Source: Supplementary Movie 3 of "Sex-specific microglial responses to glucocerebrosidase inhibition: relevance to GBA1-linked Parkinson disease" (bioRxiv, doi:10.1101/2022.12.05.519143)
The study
The authors film primary microglia from adult male and female mice, cultured on a layer of neuron-enriched cortical cells, and measure each cell's shape and movement (area, solidity, rotation, distance covered) after different treatments. One treatment is conduritol-B-epoxide (CBE), which inhibits the lysosomal enzyme glucocerebrosidase, the product of the GBA1 gene.

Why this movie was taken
The text cites it for male microglia treated with 200 µM CBE. The frames carry no treatment or sex label, so this rests on the file order and citation. Microglia are from CX3CR1 +/GFP mice and express GFP (green); the neuronal layer is from wild-type mice and is unlabelled. Single panel, live widefield fluorescence with a ×20 objective. By the methods, one picture every 5 min for 2 h, from 48 to 50 h after treatment; the file has 24 frames and no printed clock. A green scale bar is shown, but its length is not given.

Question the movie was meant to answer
What are the shape and motility of microglia over 2 h when glucocerebrosidase is inhibited?

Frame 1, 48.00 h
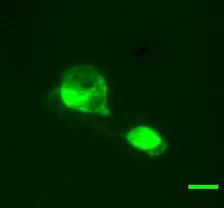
Microglia, the brain's resident macrophages, live here on a layer of unlabelled, neuron-enriched cortical cells, which they normally probe by extending and retracting actin-driven processes. They engulf debris and degrade it in lysosomes, where glucocerebrosidase splits glucosylceramide into glucose and ceramide. CBE blocks that step, so glucosylceramide should accumulate and may disturb lysosomes, membrane traffic and motility. The next 2 h test whether the cells still reshape and travel after 48 h of presumed inhibition; the movie alone cannot assign an effect to CBE without an untreated comparison.

Two microglia express GFP from the Cx3cr1 locus, and both are compact rather than ramified. The larger has a broad, rounded body that tapers to a short point facing its neighbour, plus a faint extension on the opposite side. Because GFP is soluble and fills cytosol and nucleus, its rounded dim areas, one large and a smaller oval beside the point, are probably vacuoles or phagosomes that exclude it, though thin cytoplasm could also look dim. Two small darker spots lie in the large one's zone, perhaps vesicles in cytoplasm above or below it. The bright mass beside these areas is probably the nucleus and thick surrounding cytoplasm. The smaller cell is a dense oval with a thin, dimmer pocket at its far end; its near pole tapers into a barely visible thread running toward the larger cell. Whether either cell is moving cannot yet be told.

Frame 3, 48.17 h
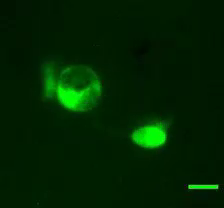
Both microglia are still remodelling their edges quickly, so presumed glucocerebrosidase inhibition has not frozen their cytoskeleton. The larger cell withdraws the point facing its neighbour over about 5 min, then rounds up. On the opposite side its faint extension disappears and a broader, sheet-like protrusion appears within the next 5 min. The body shifts slightly toward that sheet, as expected if actin polymerises at a new front while actomyosin contraction pulls in the old one, but one small shift does not establish directed migration.

The large dim compartment keeps a smooth, rounded border and a thin GFP-filled rim while the cell changes shape, which favours a vacuole or phagosome over thin cytoplasm. Its contents, and any link to stored glucosylceramide, are unknown.

The smaller cell loses its pocket at the far end, sends out a faint stalk with a widened tip from its flank, then replaces it with a short, broad ruffle. A small dim pocket shows inside its body at 48.09 h. In the second 5 min its compact body slides away from the larger cell by about a sixth of its length, so it is not only probing locally; the faint thread stays on the same line between the cells.

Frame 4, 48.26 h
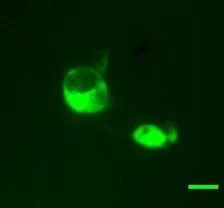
The larger microglion gives up its new front instead of following it. Within about 5 min its sheet-like protrusion is gone, the body has slipped back toward its neighbour by roughly a tenth of its width or slightly more, and a thin process has grown from the flank nearer that neighbour. The earlier shift toward the sheet was therefore not the start of directed migration. Probably the sheet's adhesions to the neuronal layer never matured, so actomyosin tension withdrew it while actin assembly began elsewhere. The bright cytoplasm spreads beneath the large compartment, whose smooth border persists, so it moves with the cell as a stable, GFP-excluding body.

The smaller cell replaces its broad ruffle with a knob on a short neck, at the end facing away from the larger cell, while its body stays almost in place. The small dim pocket seen in its body at 48.09 h shows again in about the same part of the cell, more clearly, so it is probably a vacuole or internalised fluid that drops in and out of view, though locally thinner cytoplasm would look the same. Both cells are sampling their surroundings with little net travel so far.

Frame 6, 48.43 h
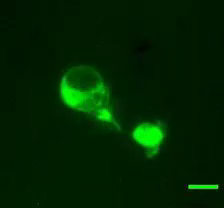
The larger microglion re-extends toward its neighbour, on the side where it withdrew its point earlier, and pulls in the thin flank process within about 5 min. The new extension carries a GFP-dense knot, then narrows to a fine process lying on the line of the smaller cell's faint thread. The bright process ends just short of that cell, but fainter signal bridges the gap, so contact is possible though unproven. Reuse of this side may reflect a lasting adhesion, a favourable path over the neurons or a neighbour-derived cue; the movie cannot separate these.

As the cell stretches, a rounded, GFP-poor compartment with a bright rim shows below the large one, where a dim oval lay at 48.00 h, then several smaller dim areas. The cell is probably heavily vacuolated, and stretching spreads the cytoplasm that hid these bodies. Within the last 5 min the small dark spots in the large compartment vanish and its dim signal falls by about a fifth, as if a thin layer of cytoplasm with its own vesicles had drained off it; fusion of those vesicles with it is an alternative. A pale, thin-walled bulge beside the extension appears and goes within about 10 min, fitting a bleb or a thin ruffle.

The smaller cell withdraws its knob, rounds up and pushes a short ruffle from its flank. Its dim pocket is still clear at 48.35 h, then fades, so it lasted at least about 15 min. Its body barely travels.

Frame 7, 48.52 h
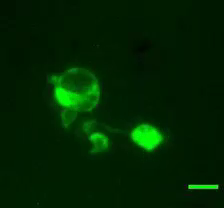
The larger microglion breaks off its reach toward its neighbour and rounds up. Its body slips back by about a sixth of its width, while the GFP-dense knot is no longer against it. A cup-shaped structure with a bright rim now lies well beyond the body, with a fainter lobe between them. Probably this is the knot, pushed out and opened into a process tip on a neck too thin to resolve; only faint haze joins the lobe to the body, so a shed cytoplasmic fragment is an alternative. The curved rim fits a ruffle or phagocytic cup, but no captured target can be seen.

A thin-walled pouch also emerges from the body's underside and a small knob from its far flank, so protrusion is now spread over several sites. The large compartment persists through this recoil.

The smaller microglion pulls in its ruffles and stays in place. The fine thread that has led from its near pole since 48.00 h is now clearly brighter and reaches the lobe. It is therefore probably the smaller cell's own process, thickened or joined by a strand left by the larger cell's retreating tip; the cup could even sit at its end.

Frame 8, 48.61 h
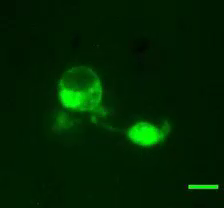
The larger microglion has probably reeled its process back in: within about 5 min the distant cup is gone, and two short stubs lie at the body margin facing its neighbour. This favours a process tip on an unresolved neck over a shed fragment, although a loose fragment could have drifted away or out of focus. No captured particle is seen returning, so the cup gives no evidence of completed phagocytosis. The cell also loses its far-flank knob, and the underside pouch becomes a diffuse patch, perhaps a ruffle lifting out of focus.

The fine thread survives this retraction and now runs from the smaller cell almost to one stub. It may be a tensioned process or a retraction fibre; contact, and any exchange between the cells, remains unproven.

The smaller microglion lengthens along the thread's axis and shifts slightly toward its neighbour, yet raises a curved ruffle at its opposite end. The large compartment persists, its lower border now flatter, perhaps pressed by the dense cytoplasm.

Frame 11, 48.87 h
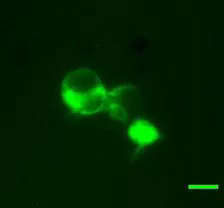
The larger microglion swings its protrusive activity from its underside back to the flank facing its neighbour. Its stubs there disappear within about 5 min while a forked ruffle sharpens below the body; that ruffle then fades as a thin, curved process starts on the neighbour-facing flank. By 48.87 h this side carries two arms, one curved and one ending in a thin-rimmed loop just short of the smaller cell. Repeated use of this side strengthens the case for a local bias, though the cause is unknown and the body follows by less than a tenth of its width.

The second rim-bounded compartment reappears as the cell extends, favouring a persistent vacuole unmasked by thinning cytoplasm over a newly made one.

The fine thread dims by 48.70 h and is almost gone by 48.78 h. It had held one line for at least 40 min, far longer than the ruffles around it, so it was probably a stable process of the smaller cell. That cell's body has crept toward its neighbour by about a fifth of its width since 48.43 h, so a weak pull along the thread is possible, but the larger body did not come to meet it. The smaller microglion also fans out a broad, faint protrusion, withdraws it within about 5 min and shows a thin process on its opposite side.

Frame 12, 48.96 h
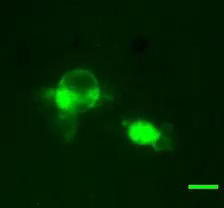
The larger microglion reverses its polarity within about 5 min. It withdraws both arms facing its neighbour, leaving only a faint stub, and pushes out a broad, thin sheet from its underside and a blunt protrusion from its far flank. Its body slips away from the neighbour by about a tenth of its width, and the GFP-dense cytoplasm shifts toward the new protrusions. Probably actomyosin tension pulled in the weakly attached arms while actin assembly took over elsewhere, since protrusions compete for actin and membrane. The looped process therefore formed no lasting hold on the neighbour, and the bias toward that side now looks weaker than I suggested.

The large compartment keeps its rounded border through this recoil, while the second loses its clear outline, probably masked again as cytoplasm redistributes.

The smaller microglion also switches sites, replacing its thin process with a broad, faint ruffle on its far side and a small knob facing the larger cell. Its body stays in place: fast remodelling continues with little net travel.

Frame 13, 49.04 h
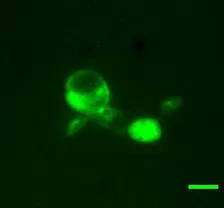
The larger microglion swings back toward its neighbour within about 5 min. It withdraws the far-flank protrusion and pushes a folded, ruffled lamella from its lower neighbour-facing side, while its body moves that way by about a fifth of its width. Last interval's sheet narrows into a blade-shaped arm, so the cell now braces on two protrusions; probably actomyosin pulls the body toward the newer one. This return revives the bias I had downgraded, though its cause remains unknown. A faint haze between the cells does not establish contact.

The large compartment travels intact, and a smaller GFP-poor area with a bright rim shows again beside it, supporting a lasting vacuole that cytoplasm intermittently masks.

The smaller microglion withdraws its ruffle and knob and rounds up almost in place. An elongated GFP-positive patch appears about half a cell width beyond it, with no visible link: probably its process tip on an unresolved neck, but a shed fragment or part of another microglion is possible.

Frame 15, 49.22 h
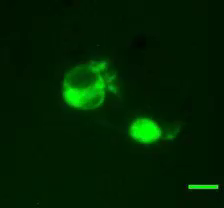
The larger microglion again drops its front without following it. Within about 5 min it retracts both the blade-shaped arm and the folded lamella, and sends a thin spike and a broader, faint process from higher on its neighbour-facing flank. By 49.22 h three short, ruffled lobes crowd that shoulder, while the body drifts about a tenth of its width away from the neighbour. Actin assembly is probably moving around the cell edge faster than adhesions can mature, so protrusion is not converted into travel.

The large compartment persists but looks more oval, perhaps squeezed by surrounding cytoplasm. The second one now shows a clear rim although the cell is compact, so stretching alone does not explain its unmasking, as I suggested; turning of the cell or cytoplasmic flow may contribute.

The smaller microglion's detached-looking patch draws in beside the body, then gives way to a faint fan on its far flank. This favours a mobile process tip over a separate cell, though its link remains unresolved; the body hardly moves.

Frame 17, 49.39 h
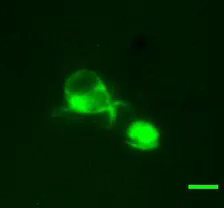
The larger microglion moves its protrusive activity right round its edge and back within about 10 min. First it clears the three lobes from its shoulder and puts out a ruffled patch and a faint sheet at its lower far side; then it pulls to a corner facing its neighbour and extends a forked process there. A thin process remains on the opposite side, so the cell is probably stretched between two weak anchorages, with the body drawn toward the fork by just over a tenth of its width. The fork's arms stop short of the smaller cell.

The large compartment rounds up again, so its oval shape was a reversible deformation. The second loses its sharp inner border just as the cell stretches, further weakening stretch as the cause of its unmasking. A persistent GFP-dense wedge between the two fits cytoplasm squeezed between vacuoles.

The smaller microglion withdraws its fan, briefly forms a small loop, then raises a curved ruffle along its underside, with a dim gap behind it. Such folds can trap fluid by macropinocytosis, but no closure is visible. Its body shifts only slightly.

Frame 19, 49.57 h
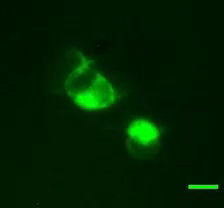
The larger microglion repolarises to the side away from its neighbour. Within about 5 min it withdraws both the fork and the opposite process, replacing the fork with a thin arc and a blurred lobe that stop short of the smaller cell. Over the next 5 min these almost vanish, and a forked, ruffled process grows beyond the large compartment, a side that has been quiet so far. Its GFP-dense mass shifts toward the neighbour by up to a fifth of a cell width while the opposite edge stays put, so cytoplasm redistributes more than the cell travels.

The large compartment narrows into a slanted oval as GFP-filled cytoplasm gathers at the base of the new process. Cortical tension probably squeezes it, although overlying cytoplasm could mask part of it in widefield. The second compartment keeps its rim.

The smaller microglion collapses its curved ruffle into a small knob, leaving no visible trapped vesicle, then spreads a broad, thin, curved-edged pouch from the same underside: a ruffle or large bleb. Its body stays nearly in place.

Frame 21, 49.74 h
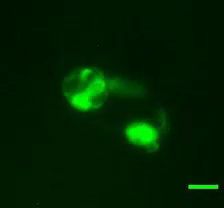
The larger microglion gathers several competing protrusions into one long process, again without its body following. Within about 5 min it flattens the forked process into a thin, ridged cap over the large compartment and raises a lobe and a forked ruffle on the neighbour-facing flank. By 49.74 h these are gone, the body is nearly round, and a broad, blunt process almost a cell width long passes the neighbour without reaching it. Its blur suggests it rises above the focal plane, probably poorly anchored to the neurons. Meanwhile the body slips back by about a tenth of its width.

Rounding reveals several GFP-poor pockets separated by a dense cytoplasmic band, supporting heavy vacuolation. The large compartment persists; the pocket nearest the neighbour could be the second one displaced by cell turning, but its identity is uncertain.

The smaller microglion withdraws its pouch within about 5 min, extends an irregular process on its far flank, then shows a thin arc there and a small looped knob below. Its body barely travels.

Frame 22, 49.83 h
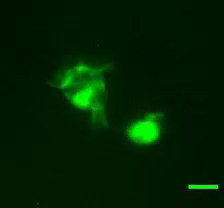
The larger microglion gives up its single long process for several small ones. Within about 5 min the blunt process is gone, which supports weak anchorage. The rounded body becomes angular, with a thin spike on the upper neighbour-facing flank, a short spike on the opposite side and a two-ribbed sheet from its lower neighbour-facing edge that stops short of the smaller cell. Concave edges between these points suggest cortical tension pulling against scattered adhesions. The GFP-dense mass hardly moves, so opposing pulls probably cancel and the cell spreads rather than travels.

The large compartment loses its smooth outline: GFP-rich patches line its outer edge and fainter bands cross it. Overlying ruffles or deformation by spreading cytoplasm are more likely than rupture, since a dim interior remains. The pocket nearest the neighbour also persists, but with a blurred border.

The smaller microglion withdraws its arc and looped knob, rounds up and extends a short, bent stalk from its upper side. Its body shifts by about a tenth of its length toward the side of that stalk, neither nearing nor leaving its neighbour.

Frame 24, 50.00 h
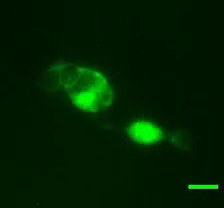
The larger microglion ends the movie by again switching its front to the side away from its neighbour. It first draws in its spikes and ribbed sheet and rounds up with ridges over its surface, then spreads a thin, faint sheet beyond the large compartment while its GFP-dense mass hardly moves. The large compartment's dim interior and neighbour-facing rim are clear again, so overlying ruffles or deformation explain its earlier blurring better than rupture. The pocket nearest the neighbour also regains its rim. A new thin-walled ring at the sheet's base may be a circular ruffle, a bleb or a vacuole; no uptake is visible.

A faint blob between the cells thins to a streak near the line the earlier thread took; its origin is unresolved.

The smaller microglion withdraws its stalk, elongates and opens a faint fan on its far side, joined to its pole by a tapering neck.

Over 2 h, both cells reshape within minutes but convert little of this into travel. This cannot be credited to CBE: in the same study's vehicle movie a microglion also keeps a rounded, GFP-poor compartment throughout, and the cells also reshape almost in place.

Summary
Microglia sample their surroundings by assembling actin at a protruding edge and withdrawing it through actomyosin tension. They travel only if adhesions hold the new front long enough for the body to follow. Here two compact GFP-expressing microglia remodel throughout, but few protrusions outlast 5–10 min. At 48.00 h the larger cell has a point facing its neighbour. It withdraws this, reaches that way again at 48.43 h, and by 48.52 h is round, with a cup-shaped structure well beyond its body, probably a process tip. The cup is gone by 48.61 h. Protrusion then moves around its edge: underside and far flank at 48.96 h, neighbour-facing side at 49.04 h, beyond its large GFP-poor compartment at 49.57 h, and a sheet on the far side at 50.00 h. The smaller cell alternates ruffles, pouches and fans around a steady oval body. The exception to this fast turnover is a fine thread from its near pole, which holds one line toward the larger cell from 48.00 to 48.70 h, brightens at 48.52 h and then fades. The large compartment, probably a vacuole or phagosome, persists as the cell deforms. The cytoskeletal steps are inferred, since only GFP is labelled.

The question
Partly answered. With glucocerebrosidase presumably inhibited, both microglia stay compact rather than branched, and shape changes are fast while net travel is small. Comparing 48.00 with 50.00 h, the larger body ends displaced by roughly a tenth of its width and the smaller by about a quarter, and they end about a tenth closer together. A dark patch in the background moves much as the smaller cell does, so drift may explain part of its travel. Excursions between frames are sometimes larger. The frames at 48.52, 48.96 and 49.57 h show the shape changes best. The movie cannot say whether CBE lowers, raises or leaves motility unchanged: it has two cells, no untreated cells, no visible treatment or sex label, and no stated scale length. The study's vehicle movie (sex and time point not given here) is a rough control: its cells are more elongated, with longer processes, but they too stay within about half a cell width over its 24 time points. Compactness is therefore the plainer difference, and even that rests on two cells. Rotation is also uncertain, because flowing cytoplasm can mimic turning.

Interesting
1. The larger microglion keeps a rounded, GFP-excluding compartment for 2 h, with smaller pockets, while the smaller cell shows only a brief one. A vehicle-treated microglion in the companion movie keeps a very similar compartment, so it need not be a CBE effect. It could be a swollen lysosome, macropinosome or phagosome. I am fairly sure it is a vacuole, unsure of its type. Test with LAMP1 staining, acidity dyes and fed dextran, confocally, counting such cells in CBE and vehicle.

2. Protrusion sites switch within about 5 min without sustained travel, while one thin thread lasts at least 40 min. Adhesions may mature too slowly in most protrusions, or this may be ordinary surveillance, since vehicle cells also reshape in place. The pattern is clear; the cause is a guess. Test by imaging F-actin and paxillin in treated and control cells, with and without neurons.

3. GFP-positive structures can look detached from the bodies: the cup at 48.52 h and, most clearly, the patch beyond the smaller cell at 49.04 h. They may be process tips on very thin necks (likely, since the patch rejoins the body and vehicle cells show similar tips) or shed fragments. In spinal cord slices microglia can form and retract a phagocytic cup in about 4 min (PMC7250868), which fits the cup's brief life. Test with a membrane dye and faster, higher-resolution three-dimensional imaging.

